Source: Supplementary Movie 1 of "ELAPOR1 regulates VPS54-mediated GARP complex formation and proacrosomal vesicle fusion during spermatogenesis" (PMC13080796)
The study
The authors made mice lacking Elapor1 only in male germ cells (Elapor1-cKO, using Stra8-Cre) and compared their testes, sperm and fertility with those of Elapor1-flox mice, which carry loxP-flanked Elapor1 and serve as controls.

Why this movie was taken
It is one of a pair showing how sperm of each genotype swim. By its number and file order, this is the Elapor1-flox (control) movie; no label in the frames confirms the genotype. For sperm analysis, the paper describes cutting the cauda epididymis of the mouse in Tyrode's solution at 37 °C and letting sperm disperse for 30 min; the movie was presumably prepared in this way. It is a single panel of greyscale light microscopy, with no fluorescent marker described. The frame interval, total duration, magnification and scale are not given, and no clock or scale bar is visible in the frames supplied.

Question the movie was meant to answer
How do sperm from Elapor1-flox mice move, for comparison with sperm from Elapor1-cKO mice?

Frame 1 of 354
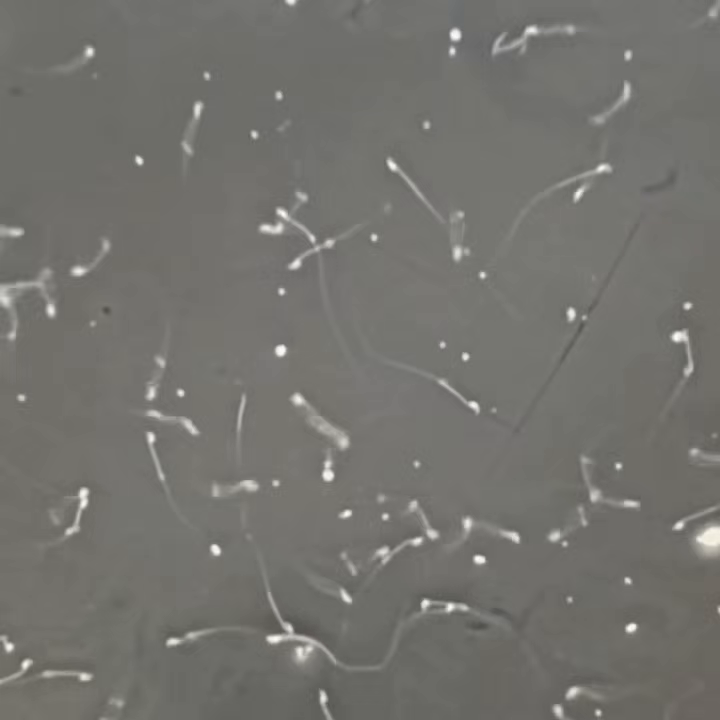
These are mature mouse sperm, presumably from the cauda epididymis of a control male. Each cell is built to swim: a compact head carries the DNA and acrosome, a midpiece is wrapped in mitochondria, and a long, thinner principal piece tapers behind it. In mammalian sperm generally, axonemal dyneins burn ATP to slide microtubule doublets past one another, and the sliding becomes bends that travel down the flagellum and push the cell forward. Much of that ATP comes from glycolysis in the principal piece. Sperm are kept quiet in the epididymis and start beating vigorously when released into medium with bicarbonate and calcium. The movie will show how these flagella beat and how well the cells progress, as a baseline for sperm that developed without ELAPOR1.

Here the sperm are dispersed as mostly single cells pointing in many directions, with some overlapping. Many have a clear head and bright midpiece, while the thin principal piece often fades from view. Several midpieces are smeared or doubled, probably because they moved during exposure, so many cells are likely beating already. Others are sharply outlined, either slow or between strokes, and some are strongly angled along the tail, which could be a beat or a fixed bend. The small round bodies are probably shed cytoplasmic droplets or epididymal debris. One frame cannot show progression.

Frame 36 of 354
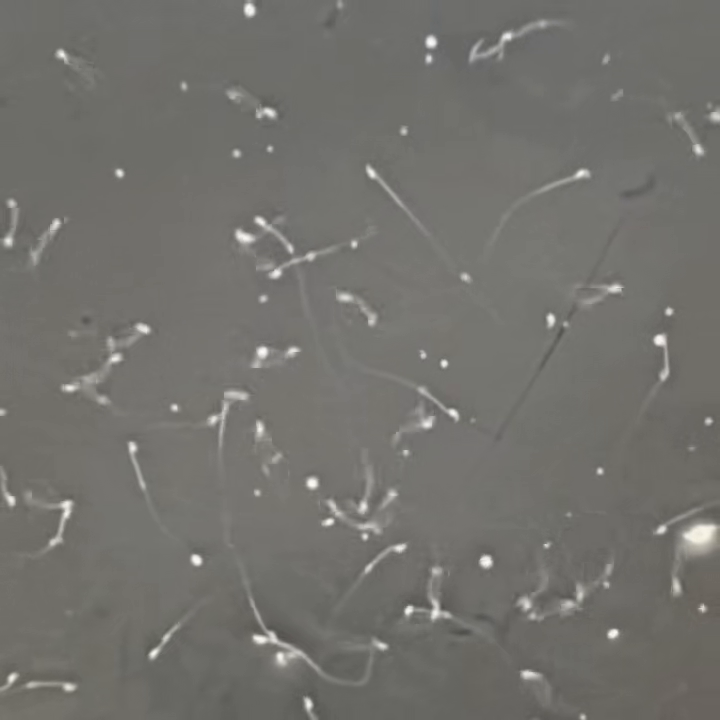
These sperm now divide into swimmers, tethered beaters and still cells. Several swimmers gain ground: the one beside the long straight sperm in the upper centre curves away down and across the field by more than its own head-and-midpiece length, while others near the middle crowd together. Their midpieces change shape and stay blurred, as expected when dynein-driven bends keep passing along a flagellum that pushes the cell.

Two other cells, near the upper and lower left, keep their heads almost in place while their tails swing through a wide angle. Their flagella work, so the head is probably stuck to the glass, turning thrust into pivoting.

Still sperm and round bodies shift together by the same small amount, so that is stage or fluid drift, not swimming. Some strongly angled tails keep their bend, making a fixed bend likelier than a beat there. Whether the still sperm are dead, depleted of ATP or stuck cannot be told, and without a time scale, speed remains unknown.

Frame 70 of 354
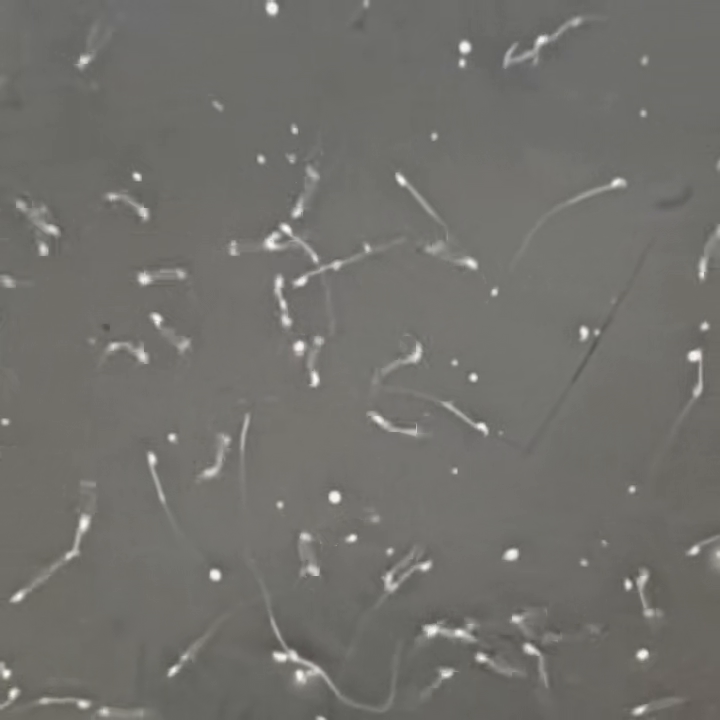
The free sperm keep converting their beats into travel, and several turn as they go. One near the top swims down about two head-and-midpiece lengths, even allowing for the field's shared drift. Another, in the middle, appears to head up and then swing sideways past a resting neighbour. Curved paths imply that the flagellum bends more strongly to one side than the other. In mammalian sperm generally, calcium entering through CatSper channels strengthens that asymmetry, but nothing here reports calcium.

The tangled swimmers at lower right separate, one moving away from the rest, so they were probably crossing rather than lastingly stuck together.

The upper-left cell still holds its head in place, while its tail sweeps steadily round by about a right angle, supporting a tethered head with a working axoneme. The sharply angled sperm at the right edge keeps exactly the same bend, so its angle is fixed. The other still sperm show no recovery of beating.

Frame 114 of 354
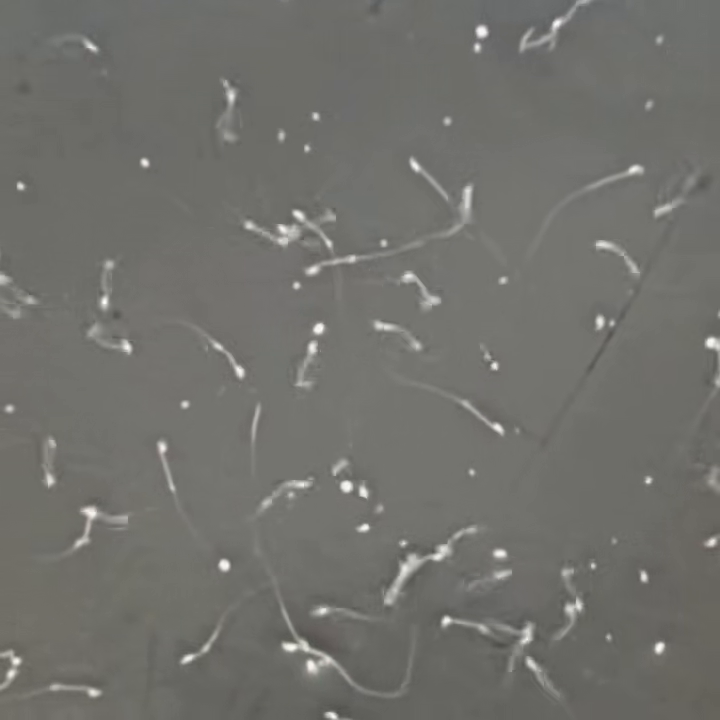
These free swimmers keep turning in both directions, so the bias in bending seems to belong to each cell rather than to a shared flow. One enters heading down at the right edge, then turns clockwise and crosses leftward by well over a head-and-midpiece length against the shared drift. Another, beside the long curved sperm, turns counterclockwise from downward to rightward. A third swims leftward, then turns counterclockwise and runs down to the bright round body.

The two tethered cells show the same split. The one near the upper left keeps its head anchored while its tail sweeps counterclockwise by well over a right angle, roughly 140 degrees; the one at lower left pivots clockwise by about a right angle. A persistently lopsided beat would turn a free cell and pivot an anchored one, so both may share this cause. In other work on mouse sperm, the side of the asymmetric head that faces the glass sets the direction of both movements [PMC4354980], but head side cannot be seen here.

Crowded swimmers at lower right keep crossing without forming a stable clump. The long resting sperm hold their shapes and show no renewed beating.

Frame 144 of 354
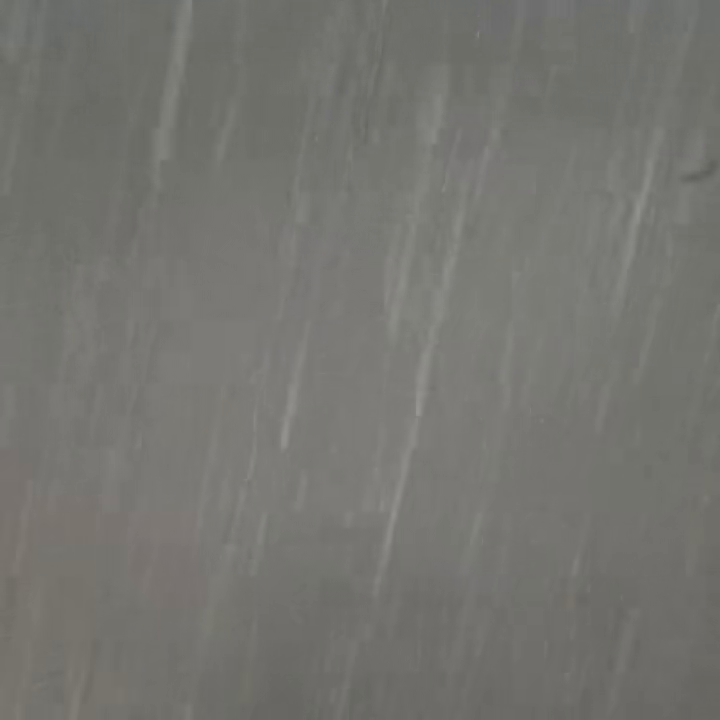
Until the field is moved, these sperm behave as before: free cells turn driven bends into travel, and anchored ones pivot. The crowded swimmers at lower right draw into a tight rosette, then fan out as separate, actively bending cells, so collisions do not bind them lastingly. One swimmer at the left pulls rightward away from its neighbour. The anchored cell near the upper left sweeps its tail on in the same sense, by roughly 50 degrees, around a nearly fixed head.

Contact can also halt a swimmer. One left of centre advances by about half a head-and-midpiece length until its head meets the end of a resting sperm. It then stops gaining ground but keeps bending, its midpiece swinging from slanting to nearly upright. Its axoneme still works, so the neighbour or the glass is probably blocking it; the resting sperm it touches does not move.

In the current frame every cell is a parallel streak because the sample is being moved, so the streaks say nothing about swimming, and these individuals may not be traceable afterward.

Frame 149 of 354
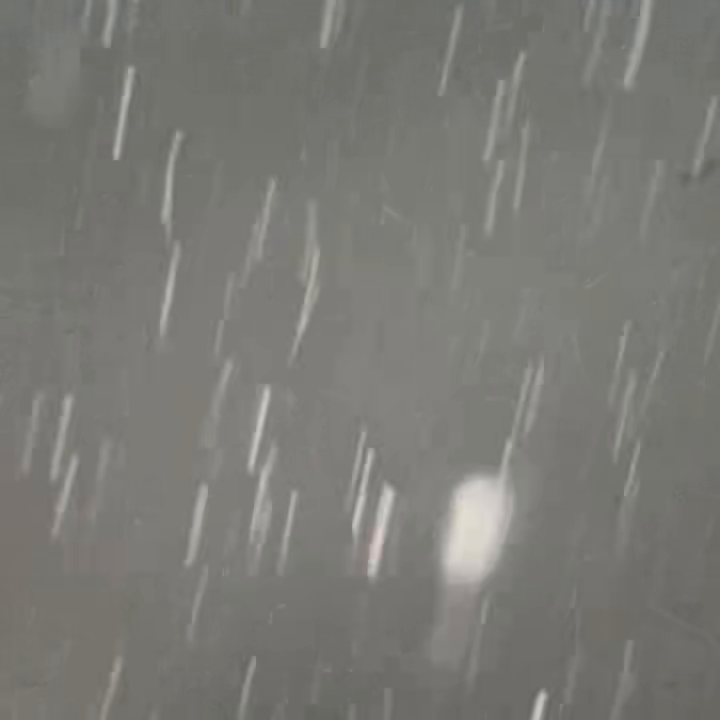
The sperm are still being carried past the camera, so these frames say nothing about how the flagella beat. The streaks stay nearly parallel but shorten as the sample slows, and swimmers heading in different directions, as in the earlier field, could not all move along one shared line. A few streaks curve or double, which might reflect a cell's own bending or turning during the exposure, but overlapping cells or unsteady stage travel would look the same.

The cells arriving are probably different individuals from the same suspension, so the tethered and weakly beating sperm followed earlier can no longer be traced. The many separate streaks suggest that sperm are dispersed here too, rather than gathered in one large clump. A large, bright, blurred body travels with them; it is far bigger than a sperm head and could be epididymal debris, an air bubble or a cell cluster. Motility can be judged again once the field settles.

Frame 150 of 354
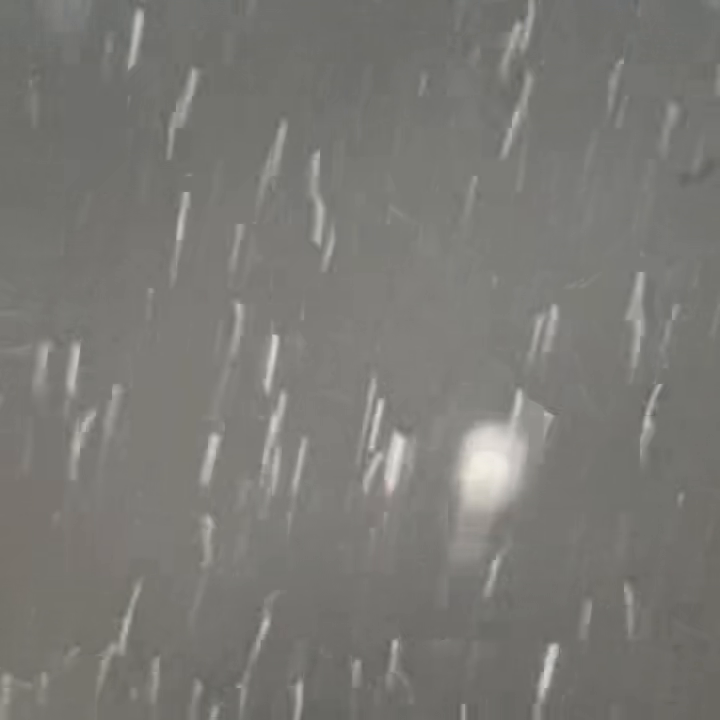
The sperm are still being carried along together as the sample slows, so no swimming can be scored yet. Neighbouring cells and the large bright body keep nearly the same spacing while shifting by a similar amount in the same direction, which is bulk transport rather than dynein-driven progress. Any swimming over a single frame would be small beside that shared shift.

As the carry slows and smears each cell less, differences between individuals begin to show. Several streaks are now kinked or tilted away from the common direction, including one beside the bright sperm in the centre and another at the left. These cells may be bending their flagella, but different resting orientations, fixed tail bends or overlap would look similar. Because many cells can be matched between these two frames, this group could be followed if the field stops here. The bright body remains too blurred to identify.

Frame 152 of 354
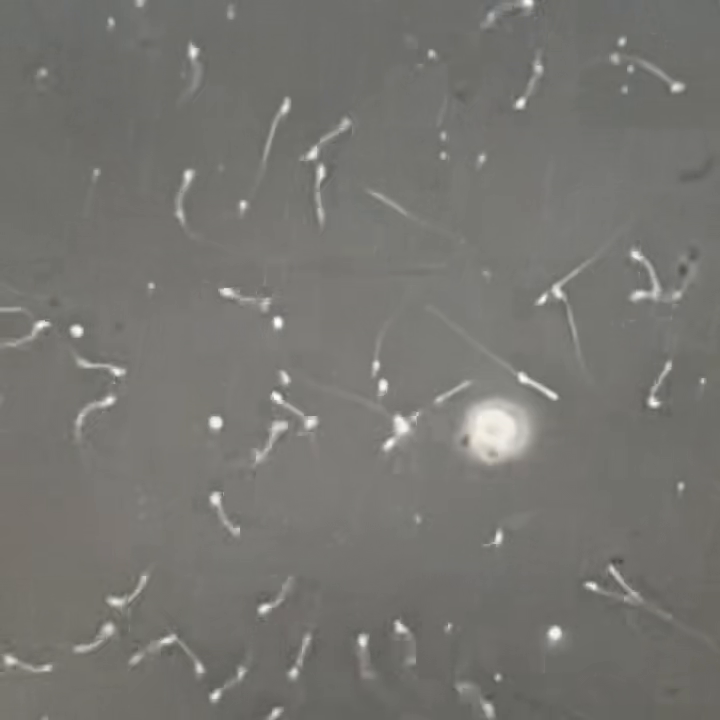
These sperm have almost stopped being carried, so their own behaviour begins to show: the bright round body and most heads barely shift over the last frame, and the streaks resolve into single cells. Near the lower edge, two neighbours change shape differently. One swings its midpiece from slanted to nearly upright, while the next goes from nearly straight to bent. Bulk flow should displace both alike, so dynein-driven bending is likely, although one frame of change with some remaining smear is thin evidence.

Other sperm look inactive. The straight cell beside the round body, and a crossed pair to its upper right, show long, sharp principal pieces that a beating tail would usually blur or lift out of focus. Nothing yet shows net progress.

The large body's smooth outline makes a sperm cluster less likely than I suggested earlier; it could be a rounded cell, a droplet or a bubble.

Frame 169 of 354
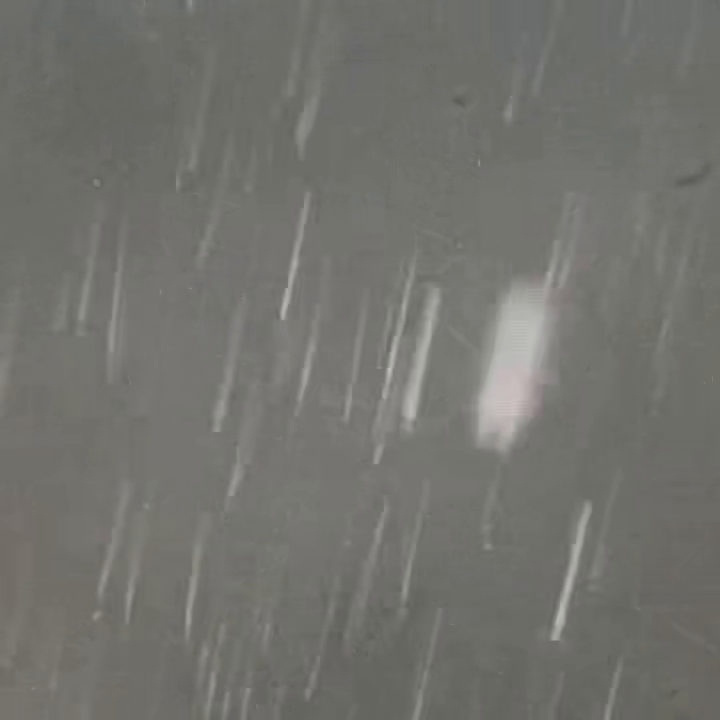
Before the field is moved again, these sperm confirm active beating, although most gain less than half a head-and-midpiece length in so short a window. With the round body and resting cells fixed in place, shape changes can now be trusted. The sperm meeting the long still cell left of the round body swings and bends differently over successive frames, and it pulls out as it does so: its head moves about two-thirds of a head-and-midpiece length farther from the contact, and the rear of its midpiece comes clear. Its dynein-driven bends therefore yield thrust, and the contact does not hold it. Another cell at left centre tilts from nearly level to steep, then curves back, and two overlapping sperm above keep flexing across each other.

The two lower-edge neighbours also keep changing shape, strengthening my earlier reading of dynein-driven bending. The straight sperm beside the round body and the crossed pair to its upper right show no beat.

Adhesion to glass or neighbours could limit progress in the others, as could weak thrust, but this still window is too short to tell. The current parallel streaks are bulk transport, so following this group ends here.

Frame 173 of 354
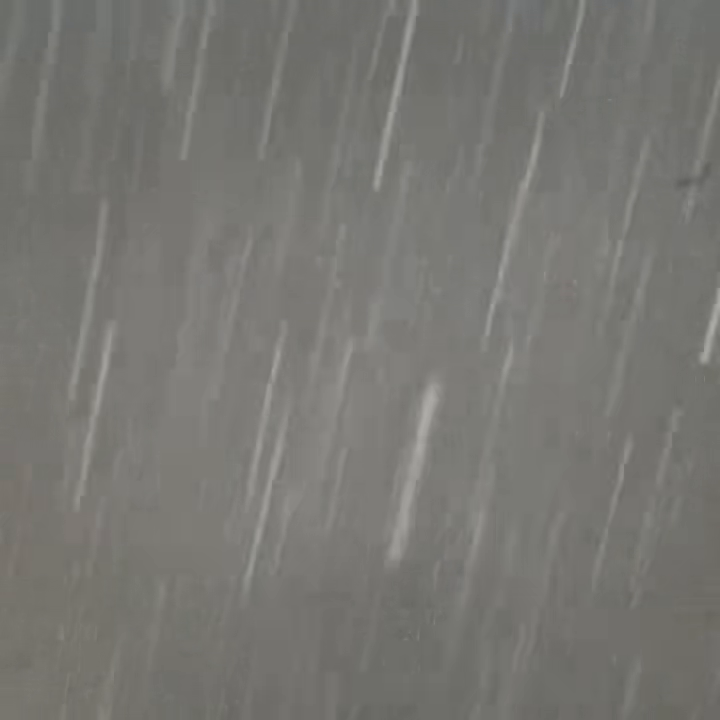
These sperm are again being carried together, so nothing in this interval reports their beating. The round body and the cells around it leave past the upper edge, while others enter from below. Streaks from separate cells lie nearly parallel and lengthen as the carry speeds up, whereas sperm swimming under their own power headed in many directions in the still fields. An apparent one-step halt is probably a repeated image, because the cells stay equally smeared. A dark mark near the right edge holds its place while every cell passes it, so the sample is moving relative to the optics.

The group whose stuck and flexing cells I described is now gone. The incoming streaks are still well separated, which suggests that sperm are dispersed here too. One is broader and softer, perhaps an out-of-focus cell or a droplet. Small kinks cannot be assigned to flagellar bending at this carry speed.

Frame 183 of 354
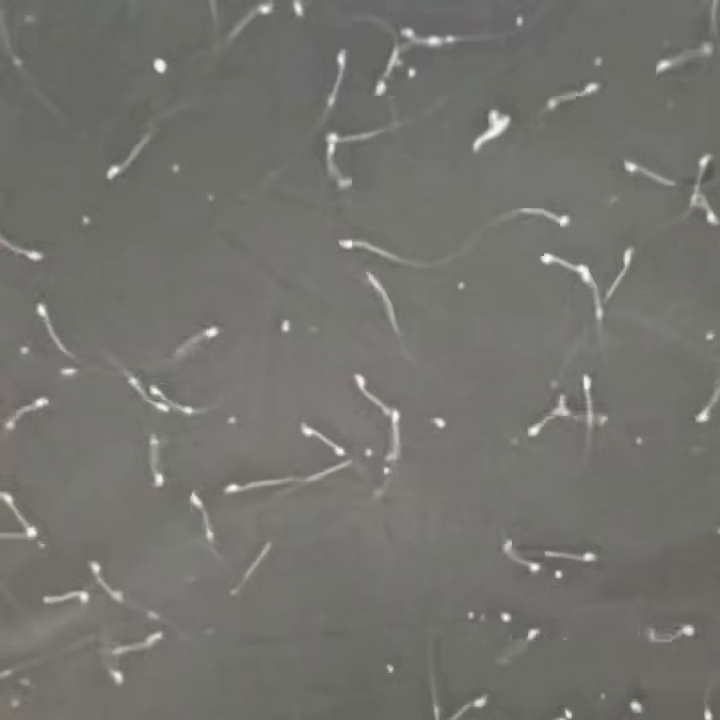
The sample has stopped, and several sperm in this new group are beating with little net travel so far. Just below the long S-shaped pair of tails near the centre, one cell swings from slanted to steep, then partly back, while its head shifts only slightly. That reversal fits alternating bends, with dyneins on opposite sides of the axoneme active in turn. The sperm at the right end of the pair arches and flexes its midpiece while its head barely shifts, and the one at the left end flexes more weakly. A few frames of stillness cannot separate heads stuck to the glass from slow swimmers caught between strokes.

Crossed sperm at right of centre change their mutual angles, so some of that group is active. The long straight sperm left of centre shows no beat.

The broad streak noted earlier resolves into a thick, irregular body that keeps its shape, so a clump or folded cell is likelier than a droplet.

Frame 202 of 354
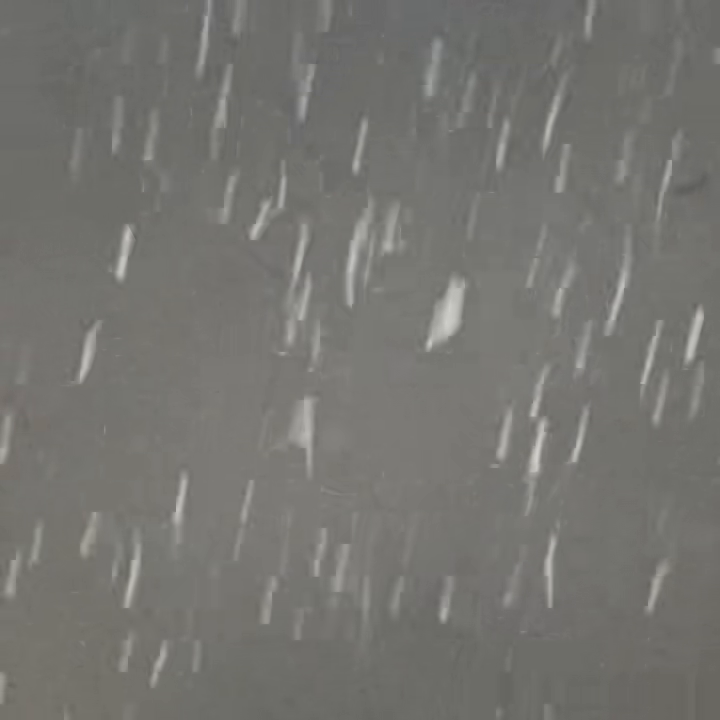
Before the field is moved again, these sperm show the whole range from slow progress to fixed flexing. The cell just below the long S-shaped pair keeps changing its bend while its leading end works upward, about half its visible length, to meet the left-hand head of the pair, so its flagellum produces some net thrust.

The sperm at the pair's right end also gains ground. Its midpiece alternates between arched and nearly straight, as expected if dyneins on opposite sides of the axoneme act in turn, while its head works outward by about half a head-and-midpiece length, so it is a slow swimmer rather than a stuck cell. Its left partner keeps its head fixed and flexes only weakly. Left of centre, one cell swings its tail from slanted to nearly upright around a steady head, so adhesion probably turns its beat into pivoting. Sperm in the crossed group at right keep flexing, and one edges away leftward, while the long straight sperm stays inactive.

The thick irregular body keeps its shape until the parallel streaks appear. These are bulk transport and report no beating.

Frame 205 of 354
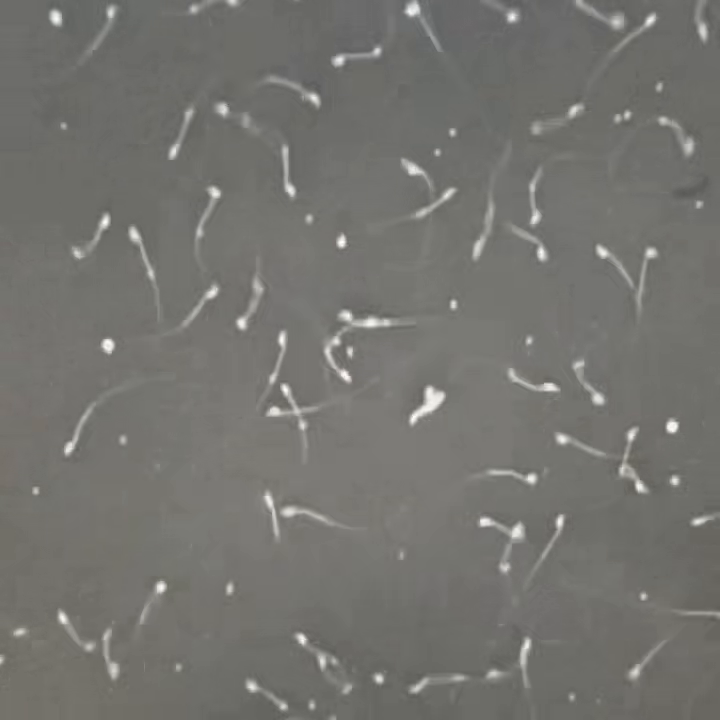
These sperm are carried along together and then almost stop, so the interval measures bulk transport rather than flagellar thrust. The thick irregular body and the cells around it descend by shrinking steps while keeping much the same spacing, and the parallel streaks resolve into sperm pointing in many directions. This is the same group as before, moved within view: the irregular body, the crossed pair above and the S-shaped sperm below keep their arrangement, and the slow swimmer still lies against the S-shaped sperm's head. Individuals can therefore be followed on.

The cells are mostly separate, with a few crossing pairs. Their midpieces range from nearly straight to arched or hooked, as expected if dynein-driven bends are caught at different phases, but fixed bends would look similar in one clear view. Several long, sharp principal pieces suggest slow or resting cells.

Some sperm carry a second bright bead where the midpiece seems to end. In mouse sperm the cytoplasmic droplet migrates to that junction, the annulus, and only a tiny remnant usually persists in the cauda [PMC9941515]. The bead could be such a remnant, though the junction itself, overlap or a sharp bend is possible. Beating and progress cannot yet be judged.

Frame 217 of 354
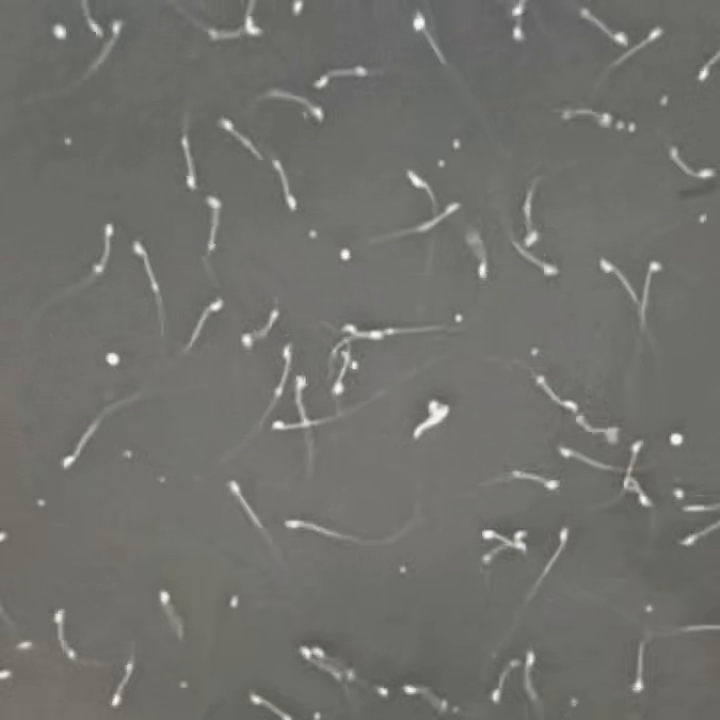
These sperm can be judged again because the carry stops early in the interval, and in this short span most beating cells flex more than they travel. The clearest swimmer is the steep cell beside the horizontal, S-shaped sperm below the crossed pair, the same one that earlier worked up to that sperm's head. After allowing for the shared shift, it moves up and away by about one head-and-midpiece length, tilting as it goes, so the contact did not hold it. Two cells right of the thick irregular body gain less ground while swinging between flatter and steeper angles.

Near the upper right, one sperm goes from arched through straight to curved the other way. That reversal fits dyneins acting alternately on opposite sides of the axoneme. The hooked cell hanging below the central horizontal sperm straightens and swings to the other side without net gain, so it may be caught there or between strokes.

The V-shaped pair and several long sperm keep their shapes, showing no beat. The distal bead stays with individual cells over time, which makes chance overlap unlikely and leaves a retained cytoplasmic droplet or the midpiece junction itself.

